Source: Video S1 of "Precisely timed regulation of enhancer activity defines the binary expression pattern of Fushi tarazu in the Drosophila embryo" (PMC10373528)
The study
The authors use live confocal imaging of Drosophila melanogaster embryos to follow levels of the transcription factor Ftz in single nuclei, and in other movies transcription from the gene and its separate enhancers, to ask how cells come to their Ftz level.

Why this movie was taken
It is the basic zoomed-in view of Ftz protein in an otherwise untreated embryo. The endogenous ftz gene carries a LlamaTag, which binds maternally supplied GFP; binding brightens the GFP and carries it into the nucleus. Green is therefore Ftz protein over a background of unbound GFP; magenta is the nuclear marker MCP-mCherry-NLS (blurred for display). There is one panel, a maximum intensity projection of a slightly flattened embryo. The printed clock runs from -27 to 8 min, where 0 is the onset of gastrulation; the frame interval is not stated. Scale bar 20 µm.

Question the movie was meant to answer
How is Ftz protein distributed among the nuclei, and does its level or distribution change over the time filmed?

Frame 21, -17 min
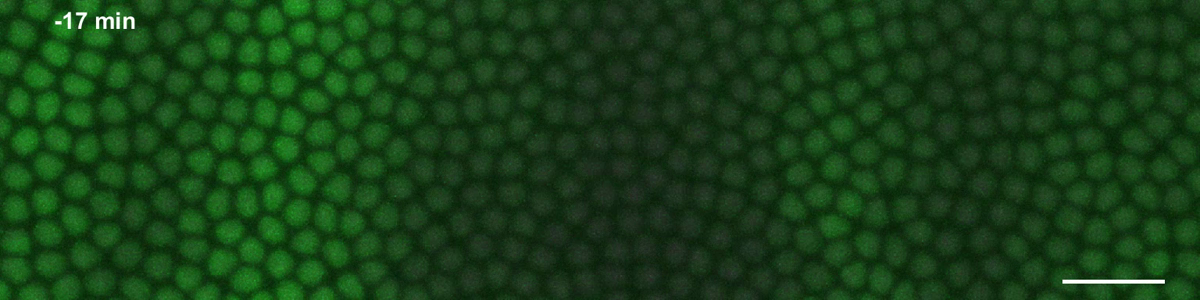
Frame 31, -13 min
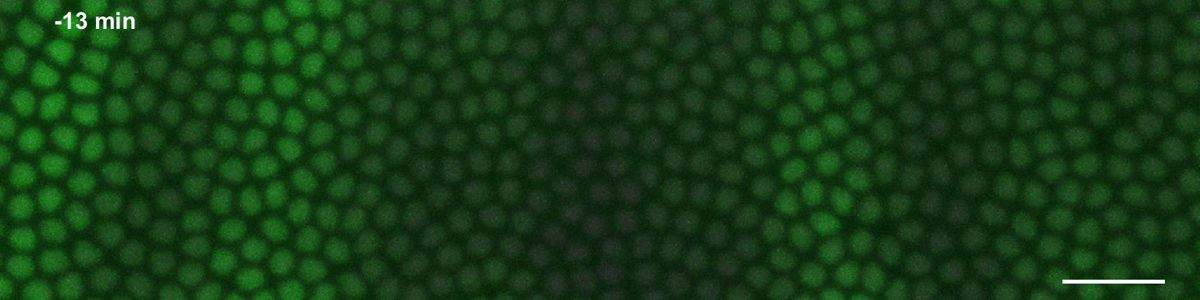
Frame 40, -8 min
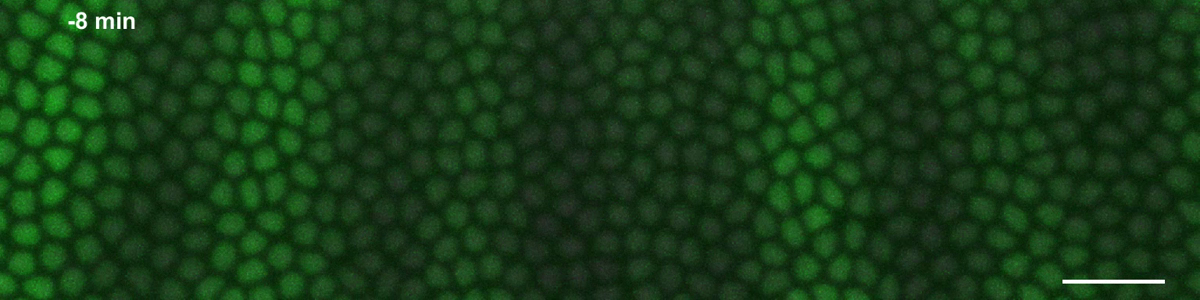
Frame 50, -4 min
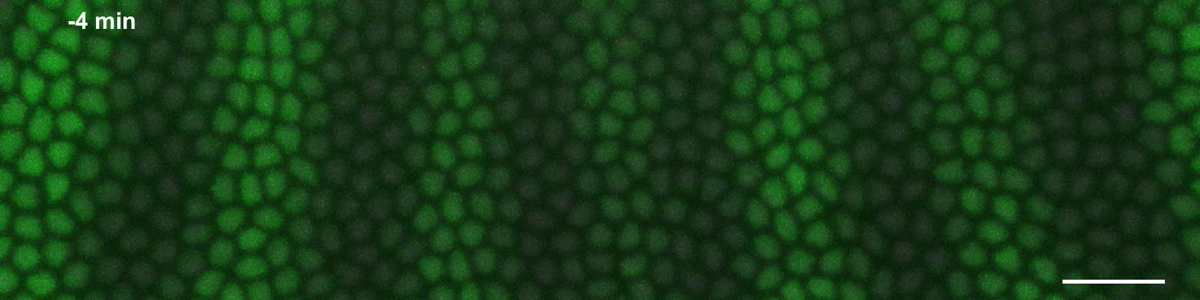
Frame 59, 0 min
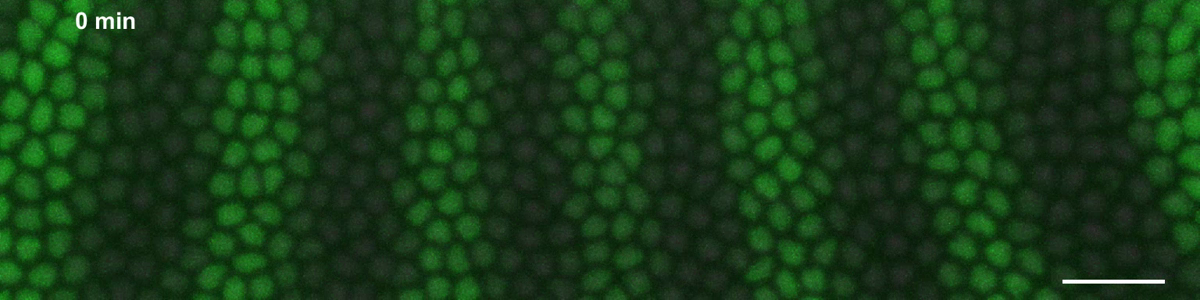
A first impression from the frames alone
Nuclei with high early Ftz lose it almost completely. The flank nuclei first gain Ftz, then dim over many minutes without moving, ending near background, while mid-field nuclei that had lower Ftz later become a stripe. An early high level therefore neither guarantees nor is required for high Ftz at gastrulation. Inference: autoregulation is not yet effective at this age, perhaps because it needs a timed cofactor, or repressors override it. A cell's response to the same Ftz level may change with age.

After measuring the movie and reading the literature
Early high Ftz does not fix fate
In one filmed fly embryo, all 20 tracked nuclei beside an early bright band of the protein Ftz lost nearly all of it by gastrulation while some initially dim nuclei became stripe nuclei, which agrees with what the source paper already reports.

What cannot be tested comes first: none of the five other movies displays Ftz protein, so neither repetition of the loss nor its cause can be shown here. What follows is one embryo.

In it, 309 nuclei were tracked. All 20 tracked nuclei on the posterior flank of stripe 2 lost Ftz, from a mean of 103 at about -21 min to 50 at gastrulation, none above 60.3. I picked that flank knowing it goes dark, so the better test is matched level: of 30 nuclei with early Ftz of 107-118, 16 ended high, 6 intermediate and 8 low. Conversely, 45 of the 113 dimmest nuclei ended high. So early high Ftz neither guarantees nor is required for late high Ftz. It is not irrelevant: of the 57 brightest early nuclei 34 ended high and only 14 low.

The loss is real. The nuclear-to-cytoplasmic ratio fell from 1.96 to 1.34 in the flank and held near 2.0 in the stripe core, and nuclei shifted only 0.8-1.5 um along the axis. The earlier gain is less secure, because cytoplasmic signal rose too.

The likeliest cause, inferred, is that early production stops by position and short-lived Ftz decays. In another embryo zebra activity behind stripe 2 fell to 0.00-0.08 of nucleus-frames by -28 to -24 min. Against this, zebra also becomes weak inside stripe 2, and nuclei nearer the stripe stay active until about -20 min, so zebra alone does not separate losers from keepers.

The source paper already reports the point. Figure 1E shows future-low nuclei with an early hump, the text says Ftz level does not drive the choice, Figure 4 argues for a timer, and early heat-shock Ftz induced the autoregulatory reporter in 0 of 7 embryos against 7 of 7 late. Only the location, stripe 2's flank, is additional.

The phrase 'not yet effective at this age' is too general. An autoregulatory reporter already fires near stripe 2 at -29 min; of 13 early-active nuclei 4 fired again and 9 did not, with 2 of those 9 tracks lost. This might be early autoregulation later repressed, but a stripe-2 element nested in the upstream element (PMC12752513) explains it more simply. Observation confirmed; interpretation partly supported; already in the source paper.

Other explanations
1. Unbound GFP, bleaching, focus, display: not the cause of the loss, since N/C falls in the flank and holds in the stripe core; may contribute to the small early rise. 3% for the loss.
2. Nuclei moving out of the domain: AP shift 0.8-1.5 um in tracked nuclei. 2%.
3. Timer alone (missing cofactor): for, heat shock 0 of 7 early and 7 of 7 late. Against as sufficient, 16 of 30 nuclei matched for early level stay high. 10%.
4. Repressors override an already competent autoregulatory enhancer in the flank: for, transient reporter spots beside stripe 2 and inter-stripe-core repression stated in the paper. Against, early heat shock 0 of 7, late heat shock activates other inter-stripe nuclei, and the stripe-2 element is nested in the upstream element. Untested; about 20% that it contributes in stripe 2 (this overlaps the best account).
5. Faster Ftz turnover in the flank: untested; the fall of 4.9-8.8 min half-life needs no extra degradation given the short half-life the paper states. 5%.

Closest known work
PMC10373528 (opened, source; nearest): same result and interpretation for boundary nuclei of stripes 3-5. Left as new: only the location, the flank of stripe 2, in one embryo.
PMC12752513 (opened, selected passages): ftz2 core element is nested in the upstream/autoregulatory element; stripe-specific elements act before 7-stripe elements. Offers an explanation for early stripe 2 reporter activity; does not follow protein in tracked nuclei as far as I read.
PMC7864633 (not opened, abstract only): eve stripes move by exchange of bursting nuclei from posterior to anterior flanks; similar event, transcription of another gene.
PMC8527495 (not opened): zebra element not required for viability.
PMC10428078 (not opened; named): companion on a bistable autoregulatory module, content unchecked.

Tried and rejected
A check returned nothing and was redone as a check. Repeated frames, bleaching, unbound GFP and movement tested and rejected as causes of the loss. Other movies cannot be used for protein. Constant detections at x about 180 in the whole-embryo autoregulatory movie are probably clock text and were not counted. Early autoregulatory activity near stripe 2 was followed as possible novelty and downgraded after; my count was corrected from 10 of 13 to 9 of 13 (7 of 11 scorable). Tracking in that movie is fragmentary (64 complete of 667 fragments), so those histories are provisional. Not done: per-stripe statistics, an outcome-blind choice of flank, a second protein movie (none exists among those opened).

